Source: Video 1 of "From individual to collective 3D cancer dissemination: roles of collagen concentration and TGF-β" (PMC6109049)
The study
The authors embed H1299 cells, a human non-small cell lung cancer line derived from a metastatic site, in 3D collagen I gels inside microfluidic devices. They vary the collagen concentration (2.5, 4 or 6 mg/mL) and the presence of TGF-β, and follow cell migration and morphology.

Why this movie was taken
It is one of three movies cited together for individual-cell migration at different collagen concentrations, apparently without TGF-β. By file order it is probably the 2.5 mg/mL gel, but neither the caption nor the frames say so. Label-free phase-contrast imaging, single panel, no fluorescent marker. The device has a central channel filled with collagen and embedded cells, held in place by posts, with a media channel on each side. The large faint ring in the gel is not identified. The methods give one image every 20 min for 24 h, in a focal plane midway through the device; about 72 distinct frames fit this. No clock or scale bar is visible.

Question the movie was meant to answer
How do individual cells embedded in this collagen gel behave over time, in position, shape and number?

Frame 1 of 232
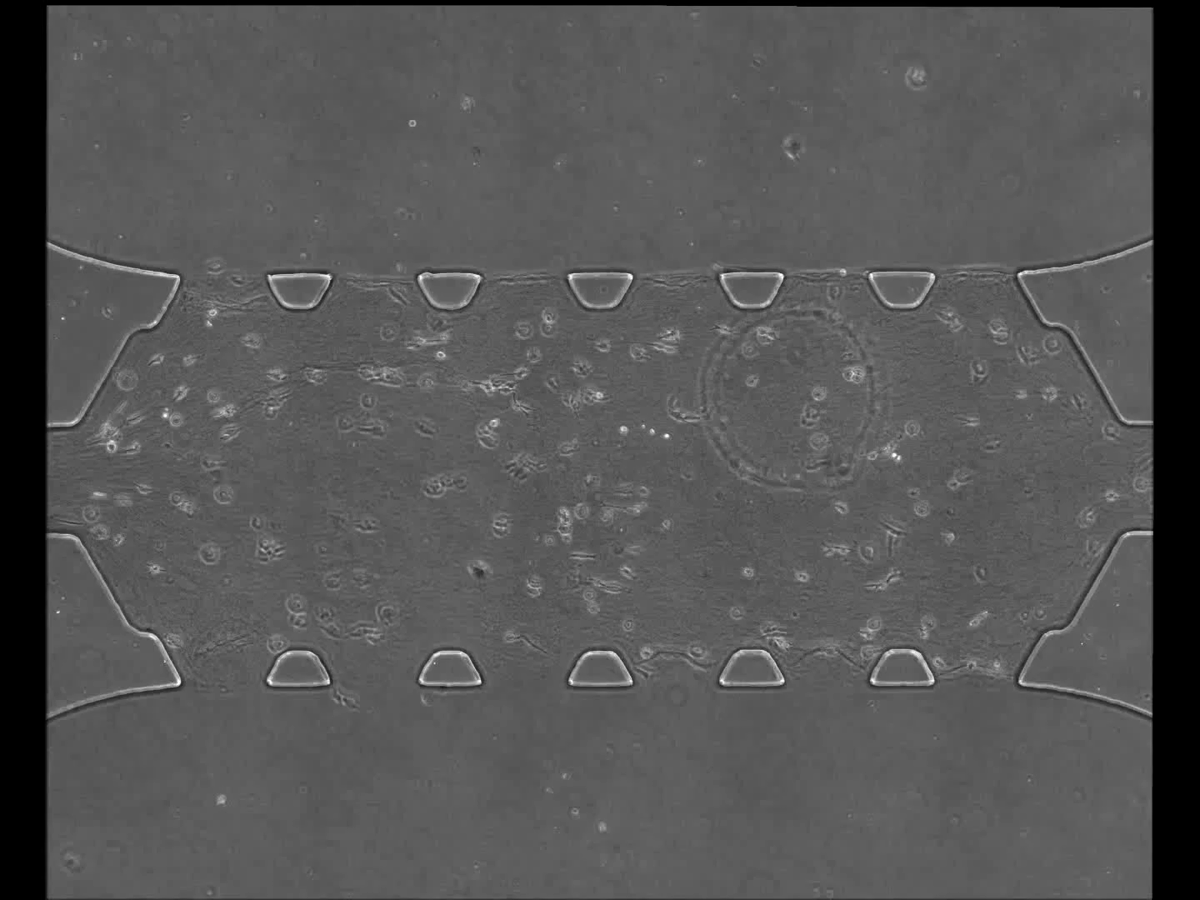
Single lung cancer cells (H1299) sit scattered through a collagen I gel that fills the central channel between two rows of posts, fed by diffusion from the media channel on either side. To move here, a cell must grip fibrils through integrins, pull with actomyosin, and either squeeze through the pores or cut a path with matrix metalloproteinases, as known from other invasive cells in collagen. Gel density sets both the pore size and the grip available, so the film asks how far cells travel, how they change shape and whether they multiply without apparent added TGF-β.

The population has already engaged the matrix to differing degrees. Many cells are spindle-shaped or drawn into thin processes, often along the channel's length, which suggests adhesion and perhaps guidance by fibrils aligned during filling. Others remain round; these may be newly embedded, not yet spread, or preparing to divide, and some ringed outlines are simply cells above or below focus. Most cells are solitary, though pairs and short strings occur, either recent sisters or chance neighbours. Wavy lines along the gel border between the lower posts could be stretched cells or the gel edge itself. A few small, very bright bodies are probably dying cells or debris. One frame cannot show who is motile.

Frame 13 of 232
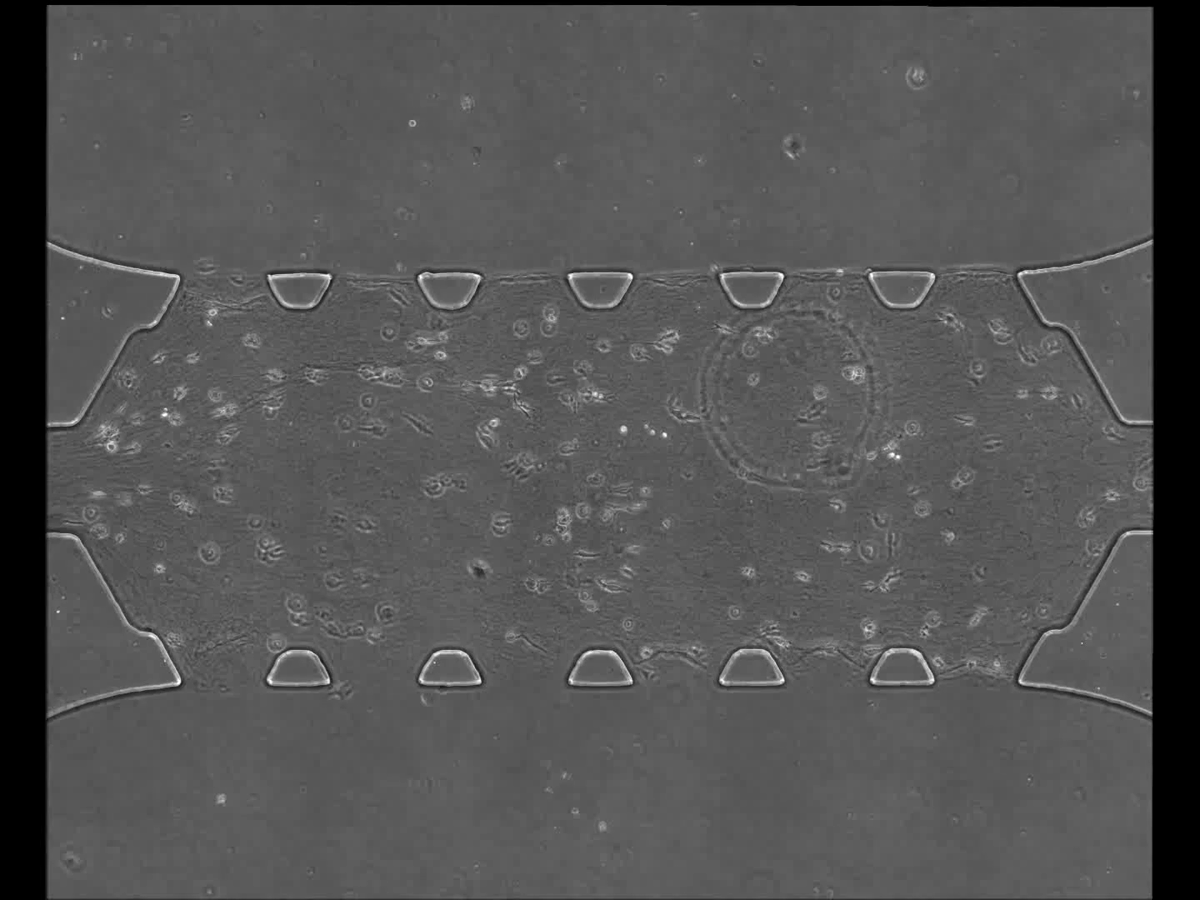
The cells remodel their shapes over this short interval, about 40 min at one image every 20 min, but few get far. Left of centre in the gel, a compact cell draws out into a slender, oblique spindle. That is most simply explained by new integrin grip at the tips and actomyosin tension between them, although tilting into the focal plane could add to the apparent stretch. Below the ring, an elongated, forked cell or pair turns upright and shifts slightly toward the lower posts, so processes are probably being extended and withdrawn as it tests the fibrils.

Most neighbours, round and spindle-shaped alike, only wobble about their positions, so elongation alone does not mean travel. I see no unambiguous division. The tiny bright bodies barely move, which fits dead cells or debris. The wavy lines between the lower posts also hold their course, favouring a gel edge or firmly anchored cells over migrating ones.

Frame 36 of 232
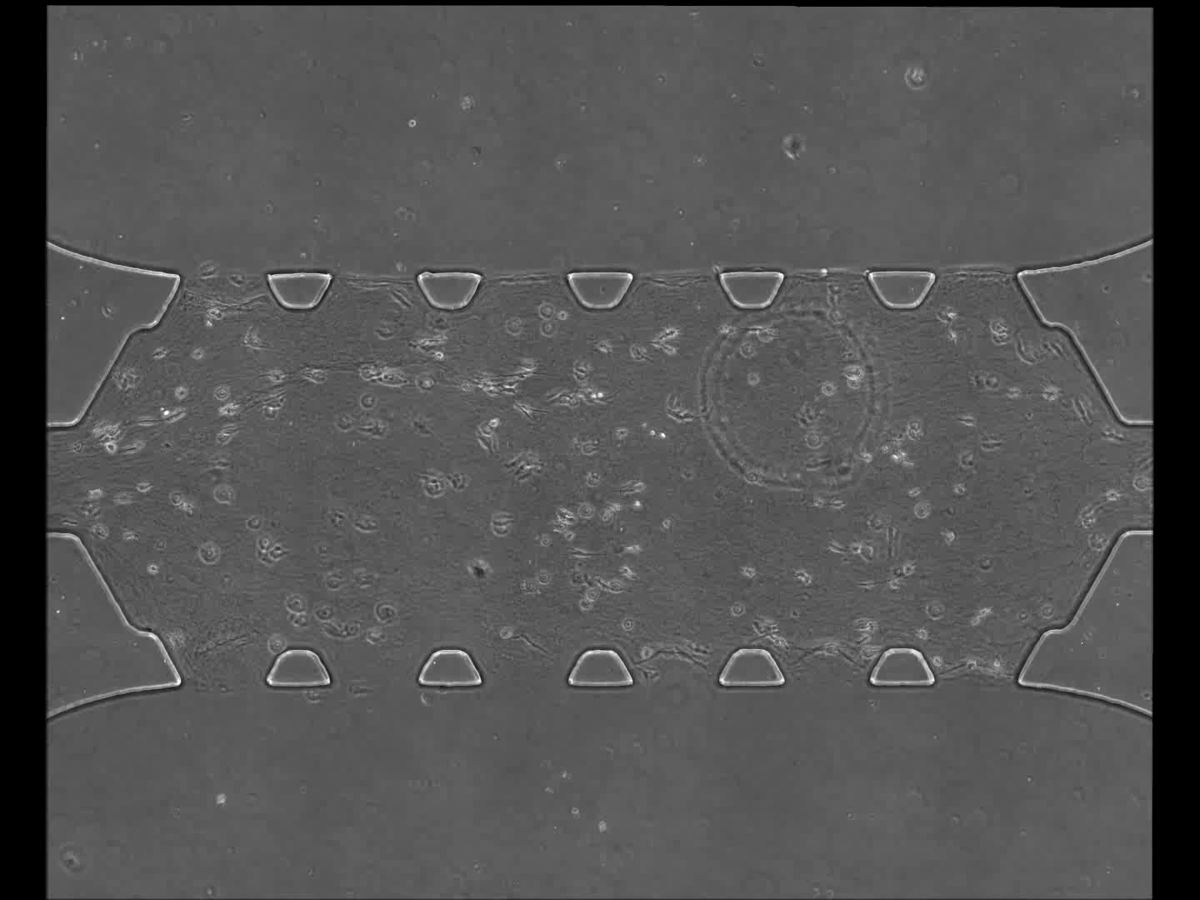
Most cells go on probing and reshaping in place over about two hours, but one compact cell below the ring appears to become two. It draws out along the channel, becomes two-lobed and leaves matched bodies about one body width apart. Division is the simplest reading; without clear mitotic rounding, stacked neighbours drawing apart remain possible.

One very bright, round body left of the ring also turns two-lobed for about an hour, flattens into a bar and opens into a single wider, duller ring. It is probably a live cell spreading, so I was wrong to group all such bodies as probably dead; cleavage with overlapping daughters is possible but unproven. The bright cluster at the ring's lower right dims only slightly.

Near the upper border, between the two rightmost posts, a rounded cell is replaced by a structure elongated into the gel, probably the same cell polarising. On the gel border nearby, a bright cell slides nearly one body width. Just outside the gel, beside the leftmost lower post, a clump resolves into two cells about three body widths apart, the clearest travel so far. The oblique spindle left of centre shortens and fades, so its stretch did not lead to sustained migration, unless it left focus.

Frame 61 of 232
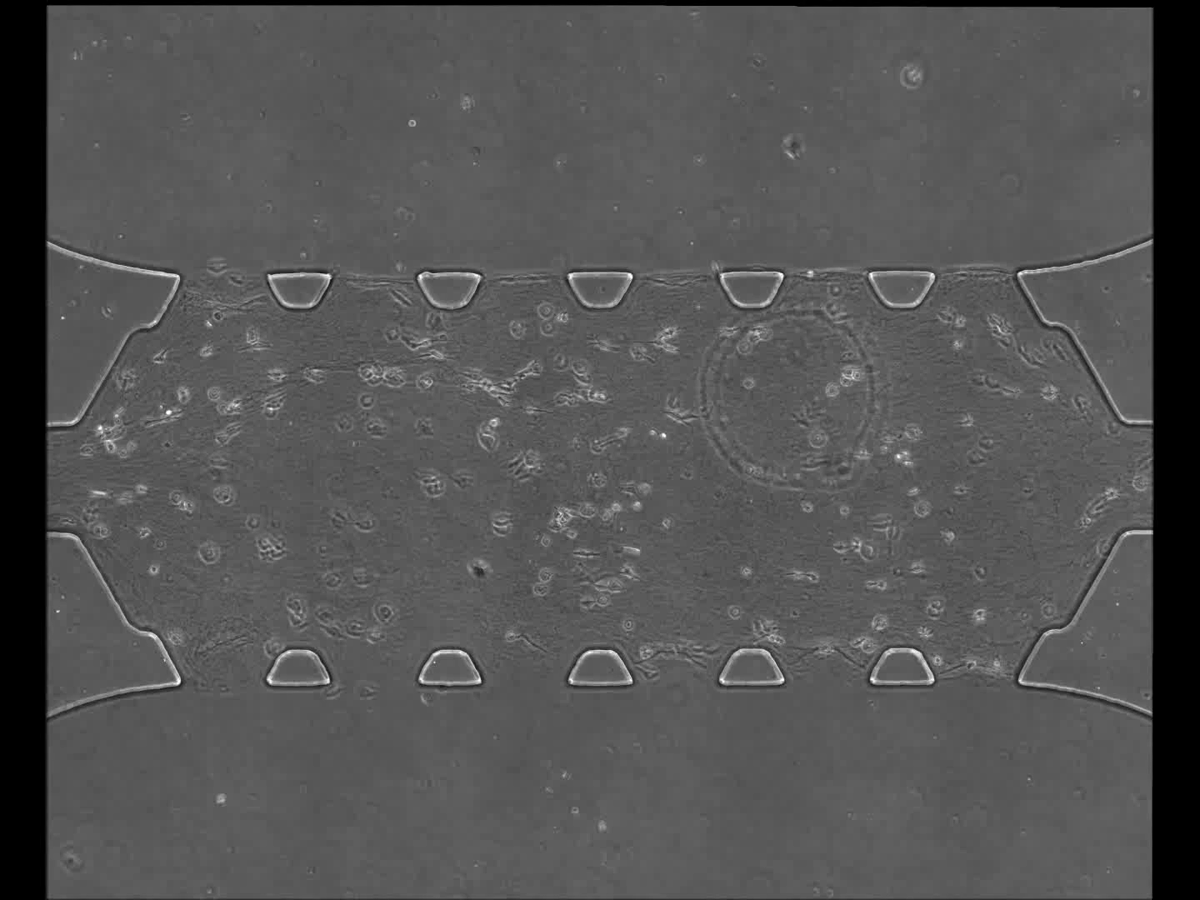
The cells keep cycling between compact and elongated states over about another two hours, and for most this turnover still produces little displacement. Below the ring, a bright, compact cell gradually becomes an elongated, two-lobed body along the channel, while a neighbouring forked cell or pair opens into a T shape. Protrusion, integrin adhesion and actomyosin contraction are probably shifting from one set of fibrils to another. Left of the ring, another spindle also develops, although two neighbouring cells lining up could look the same.

Some cells do travel. The two bodies that came from one cell below the ring move to about two body widths apart and stay distinct, which favours division over a chance overlap. The bright cell on the gel border above the ring keeps sliding steadily, about one body width more, probably crawling along the interface.

Other cells reverse: the extended structure between the two rightmost upper posts shortens into compact pieces, so the polarisation I suggested did not become sustained migration, unless part of it left focus. In the central cluster, one cell becomes a short, bright bar; it could be compacting or dividing, but I cannot resolve two daughters.

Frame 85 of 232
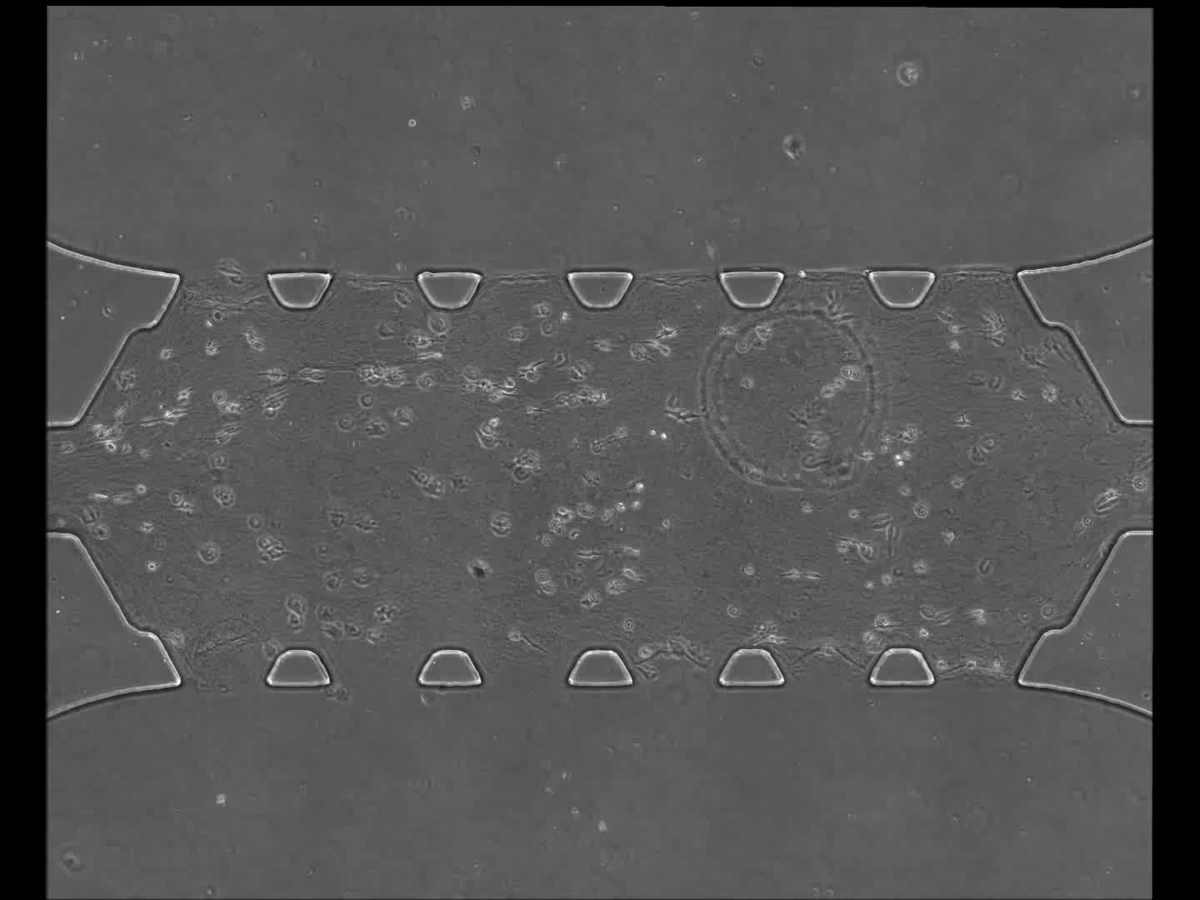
A cell at the upper edge of the gel now makes real progress: beside the left corner of the post above the ring, it extends step by step past the gel boundary and lies as a slender spindle mostly in the media channel. This gradual, outward course suggests active crawling along the gel edge or PDMS post rather than drifting; softer confinement there, or nutrients and serum, may favour it, though one cell cannot show chemotaxis. The bright cell on the border nearby also slides most of another body width.

Inside the gel, cells still reshape more than they travel. Between the two rightmost upper posts, compact pieces draw out again, so the retraction I noted was temporary. In the string left of the ring, elongated cells shorten into more separate, compact bodies, while a star-shaped cell near the lower right posts stretches along the channel.

Below the ring, the two-lobed body becomes two matched spindles end to end, and a shorter elongated body nearer the lower right post resolves into two small round ones. Division fits both, most clearly the first, but neighbours separating would look similar. A group above the lower leftmost post takes a figure-eight outline; two adjoining bodies already lay there at the start, so this shows no division.

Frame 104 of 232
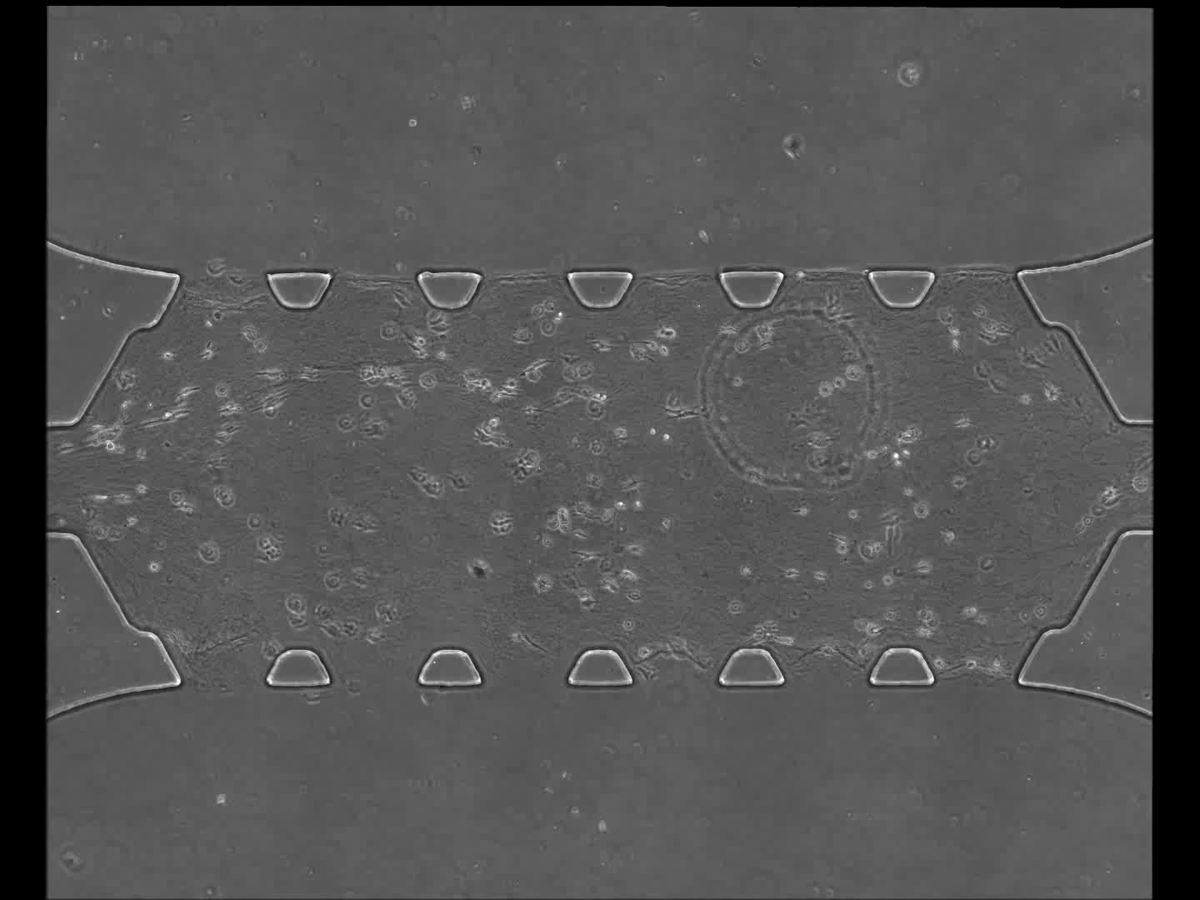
The cell that left the gel near the post above the ring keeps moving into the media channel, by nearly one body width in under two hours. It pulls clear of the gel boundary as a shorter spindle, which suits a rear that releases and follows the front. Contact with the device floor or ceiling probably gives it traction, although I cannot exclude loosening and slow drift.

Inside the collagen, cells mostly shorten or reorient in place. The cell stretched along the channel near the lower right posts becomes rounder, and the T-shaped cell or pair below the ring largely loses its crosswise arm and stands upright. Adhesions are probably letting go, so these protrusions again led to little travel.

Left of the ring, the oblique spindle gives way to two compact bodies. These were already separate neighbours when the spindle formed, joined by a long process that now thins and retracts, so this is not division. Below the ring, the two end-to-end spindles lose their contact and begin to separate as matched bodies, which supports division there. The figure-eight above the lower leftmost post persists without separating clearly, so it adds no support for division.

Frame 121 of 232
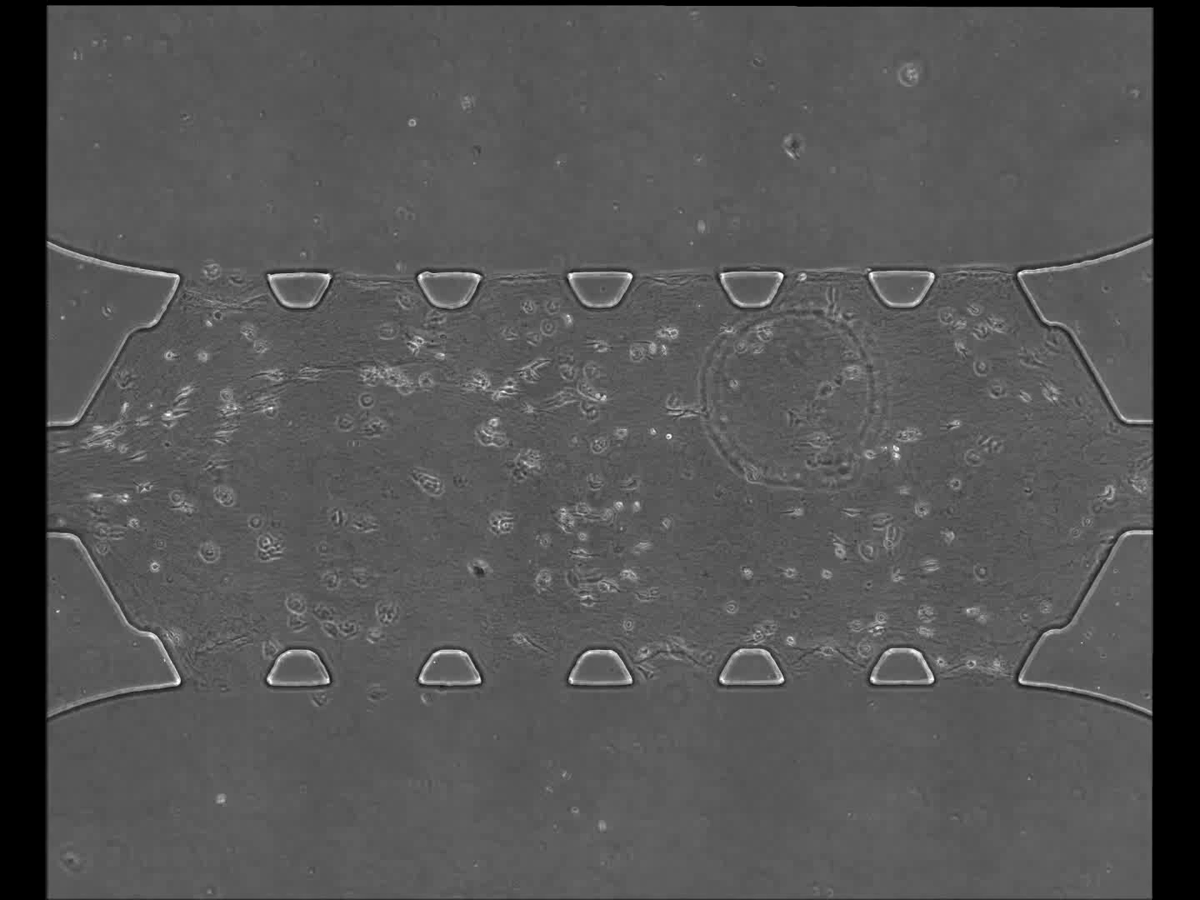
The outbound cell above the ring advances about another half body width into the media channel in a little over an hour, becoming shorter and more upright. Its small, consistent steps still favour crawling. At the upper left, a cell that has lain just outside the gel since the start draws back from its neighbour and rounds up with a mottled interior, as a cell entering mitosis would; simple detachment is also possible. Near the lower border, the right-hand member of the pair outside the gel moves more than one body width along the channel, so the gel edge allows more movement than most of the interior.

Within the collagen, cells mainly exchange one shape for another. Above the post below the ring, a spindle gives way to compact bodies, probably through rear retraction and rounding; division is possible but unproven. The T-shaped pair regains part of its crosswise arm, so that loss was temporary, while a neighbour draws out along the channel and shifts only slightly. Renewed adhesion and contraction would explain this. Two rounded cells inside the ring lose their bright rims and darken in place, from a change of height or from death. I see no clear rise in number over this interval.

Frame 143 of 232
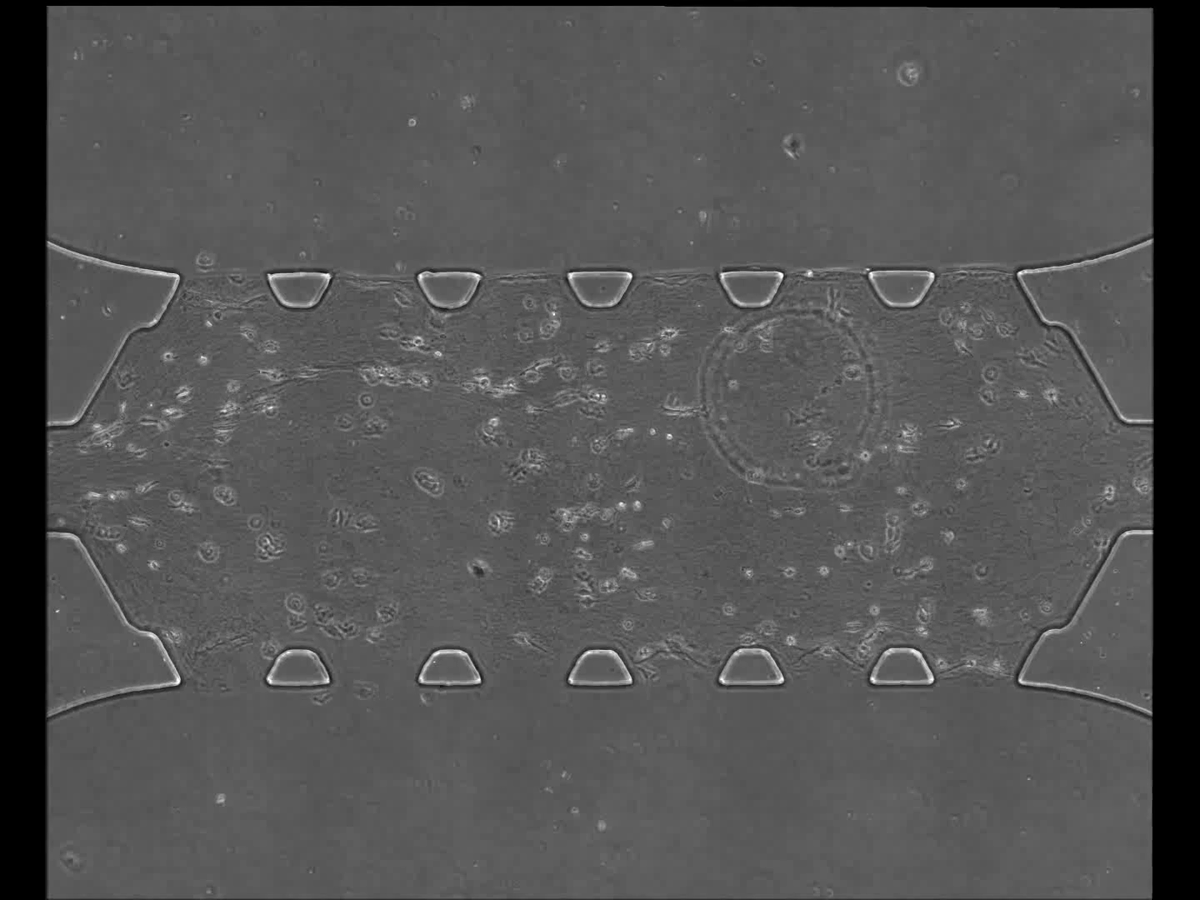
The rounded cell outside the gel at the upper left now probably divides. Over about 1.7 hours its mottled, round outline gives way to a round body lying above a separate crescent, and the upper part shifts most of a body width farther from the gel. Cleavage after the rounding I saw earlier fits best, though a second cell sliding beneath it is possible. It has been outside the collagen since the start, so this is not an exit from the gel. The outbound cell above the ring gains most of another body width and regains contrast. A bright cell between the two posts above the ring slides slightly back along the border, reversing its earlier course.

Inside, extension and retraction still largely cancel. Left of the ring, a compact cell becomes a short spindle, while spindles near the right end and in the left string shorten into compact or star-shaped bodies. Adhesion and contraction are probably being redistributed without a lasting front. The two cells darkening inside the ring shrink to small, fixed dark specks, which fits death at least as well as a loss of focus. The bright cluster at the ring's lower right also dulls strongly, by spreading, dispersal or death.

